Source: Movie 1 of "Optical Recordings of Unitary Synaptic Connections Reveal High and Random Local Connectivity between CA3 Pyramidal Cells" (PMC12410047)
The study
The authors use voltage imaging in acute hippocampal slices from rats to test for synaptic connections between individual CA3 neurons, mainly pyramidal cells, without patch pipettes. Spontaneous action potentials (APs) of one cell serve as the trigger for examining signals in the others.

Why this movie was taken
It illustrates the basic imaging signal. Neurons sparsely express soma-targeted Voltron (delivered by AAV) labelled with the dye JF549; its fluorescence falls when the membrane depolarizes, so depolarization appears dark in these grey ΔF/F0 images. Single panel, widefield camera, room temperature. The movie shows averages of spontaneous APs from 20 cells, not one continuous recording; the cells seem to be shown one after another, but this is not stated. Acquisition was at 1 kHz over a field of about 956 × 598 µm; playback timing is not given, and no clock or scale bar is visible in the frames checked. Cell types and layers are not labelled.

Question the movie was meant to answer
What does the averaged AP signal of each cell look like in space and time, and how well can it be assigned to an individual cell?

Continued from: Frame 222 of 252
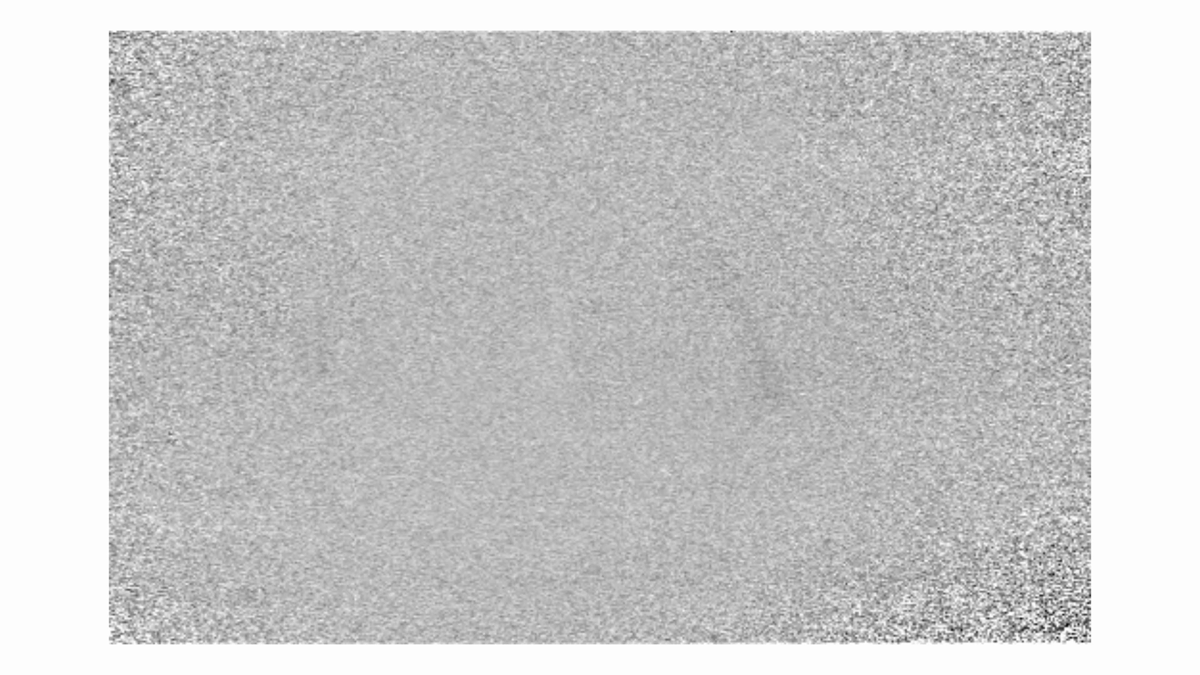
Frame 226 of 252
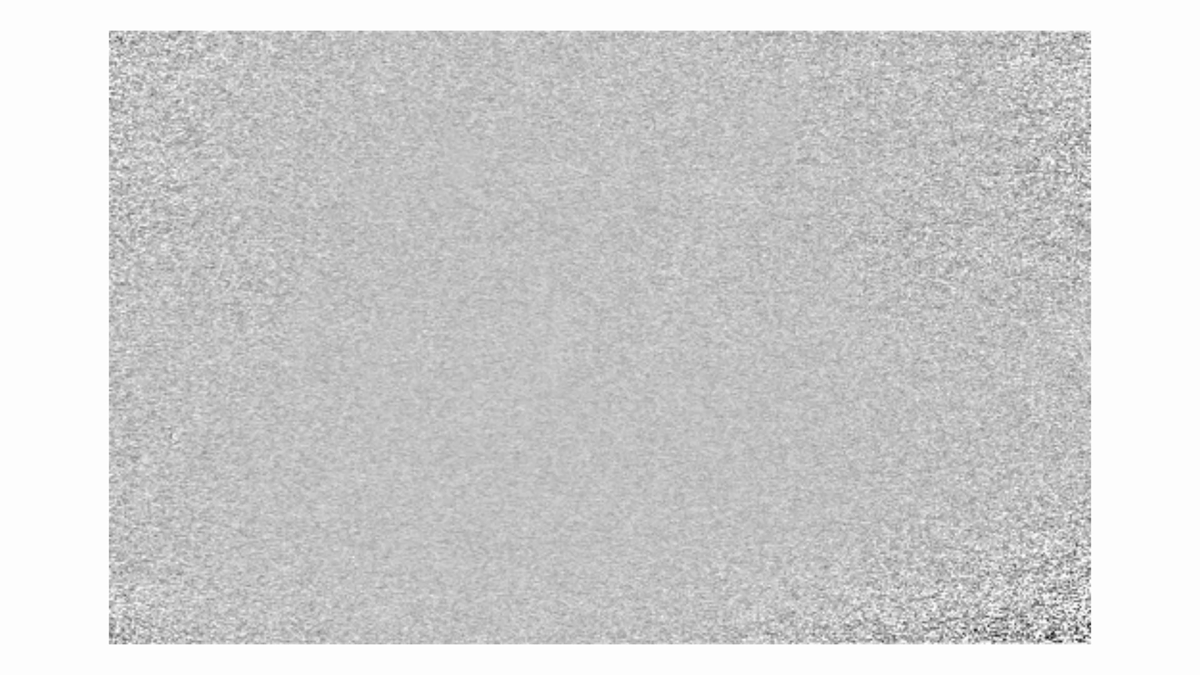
No neuron is detectably depolarized now. The partly repolarized cell has lost the last signal from its soma and dendrite, and the weak spot roughly 435 µm away has gone with it. Potassium currents could have finished returning the cell to rest, but a switch to the baseline of the next cell's average is more likely: this quiet state comes 13 frames after the last one, matching the earlier pacing, and the grain is somewhat finer, as expected if more spikes were averaged. The decline seen four frames ago therefore cannot be followed to its end.

The background is also paler. The step is about the same everywhere, including regions where no cell has been seen, and the field had darkened evenly during the previous small average. A shift this uniform is more likely a difference in baseline or illumination left uncancelled by few trials than local neuronal activity, although diffuse depolarization of many out-of-focus processes is not excluded. The distant spot's single appearance leaves noise as the likeliest reading.

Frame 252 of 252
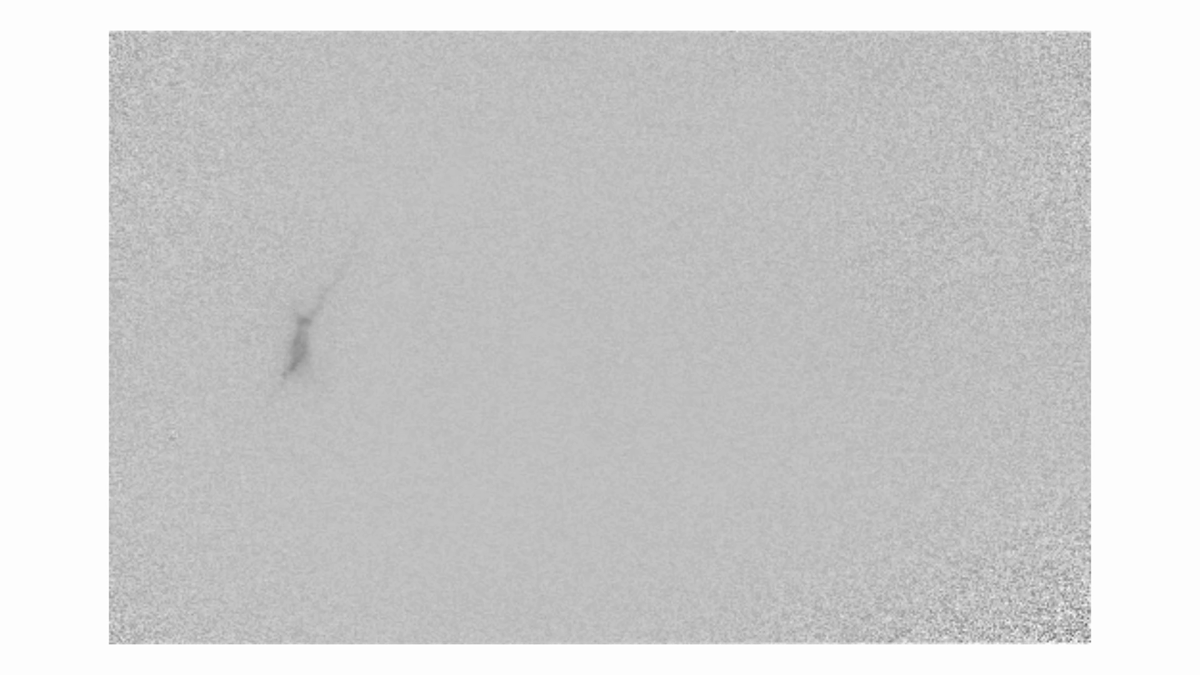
Two neurons fire in turn. The first depolarizes weakly, with a hazy soma and basal-looking side; its apical-looking dendrite then becomes slightly clearer farther out while the soma does not strengthen, consistent with a spike backpropagating into the dendrite. The haze suggests a cell lying out of focus, which makes its assignment less secure. During this average the movie's first neuron is again faintly negative to its baseline, much as in the other small averages, which fits uncancelled baseline spikes of a busy cell.

After a quiet gap with much finer grain, probably a larger average, a second neuron about 85 µm away depolarizes strongly in its elongated soma and proximal dendrite. Its soma then gains about another 10% while its apical-looking dendrite becomes traceable clearly farther out. The parallel dendrites suit neighbouring pyramidal cells, and the first shows no response, so the two are well separated.

The movie ends on this cell's third image, still depolarized and unchanged over the last frames. Every average has stopped in the same way, so the abrupt disappearances were switches between averages cut before full repolarization. Even at this low noise, no follower is visible, but small synaptic potentials could still escape this grey scale.

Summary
CA3 neurons form a sparse recurrent network, so finding connections depends on knowing which cell fired and when. In a spike, sodium current depolarizes the soma and dendrites and potassium current then repolarizes them. Voltron reports the depolarization as a fluorescence loss.

From frame 1 to 252, 20 averages follow one another, each made of only three distinct images held about four frames: one blank or with a faint foot (frame 1; already strong at 87), then two with the spike. If these are successive 1 kHz samples, each cell is seen for about 3 ms. Many cells had a pyramidal-like layout. Between the two spike images, distal dendrites often gained signal while the soma rose (1–8, 33–66, 180–188) or fell (155–163, 205–213), as backpropagation predicts. One crosswise cell lost half its signal in a single image (129–134), the briefest spike in the movie. No average runs on to full repolarization; signals end because the average switches.

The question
The movie answers partly. The averaged spike is a depolarization of a soma and its proximal dendrites, often traceable for about 100 µm, with the dendrites tending to lag. Assignment is good for many cells: signals are compact, and cells about 60–85 µm apart separate (66, 252). It is less secure where two foci or haze could mean overlap (33, 180), where dendrites nearly overlap (83–87), or where few spikes were probably averaged (75–83, 213–222). The averages are not perfectly single-cell: two sites recur in several other cells' averages. Cell identity cannot be verified without anatomy, and synaptic potentials of about 1 mV, the mean between CA3 pyramidal cells (PMC3884140), could escape this grey scale.

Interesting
1. One unidentified site appears in three averages of different neurons 75–100 µm away, mainly one image after the spike in two (71–74, 209–212) and together with it in one (167–170). An interneuron excited by several pyramidal cells would fit, since these are recruited within 1–3 ms (PMC3884140), but shared firing in small averages is as likely. Confidence is high that the site recurs, low on cause. Jittered triggers, single trials, and glutamate receptor block would separate these.

2. The neuron that opens the movie recurs at a few percent of its own spike in other averages, steady or starting before the trigger's spike (37–49, 188–200), and is negative in small averages (75–86, 222–238). Uncancelled spikes of a busy cell, within the window or the baseline, explain both signs more simply than excitation and inhibition. Confidence is moderate. Excluding trials in which it fires, then blocking GABA-A receptors, would test it.

3. The crosswise cell's fast fall (129–134) suggests a narrow-spiking interneuron. Confidence is low to moderate, because trigger timing differs between averages and the type is not labelled. Faster imaging and post hoc staining would test it.

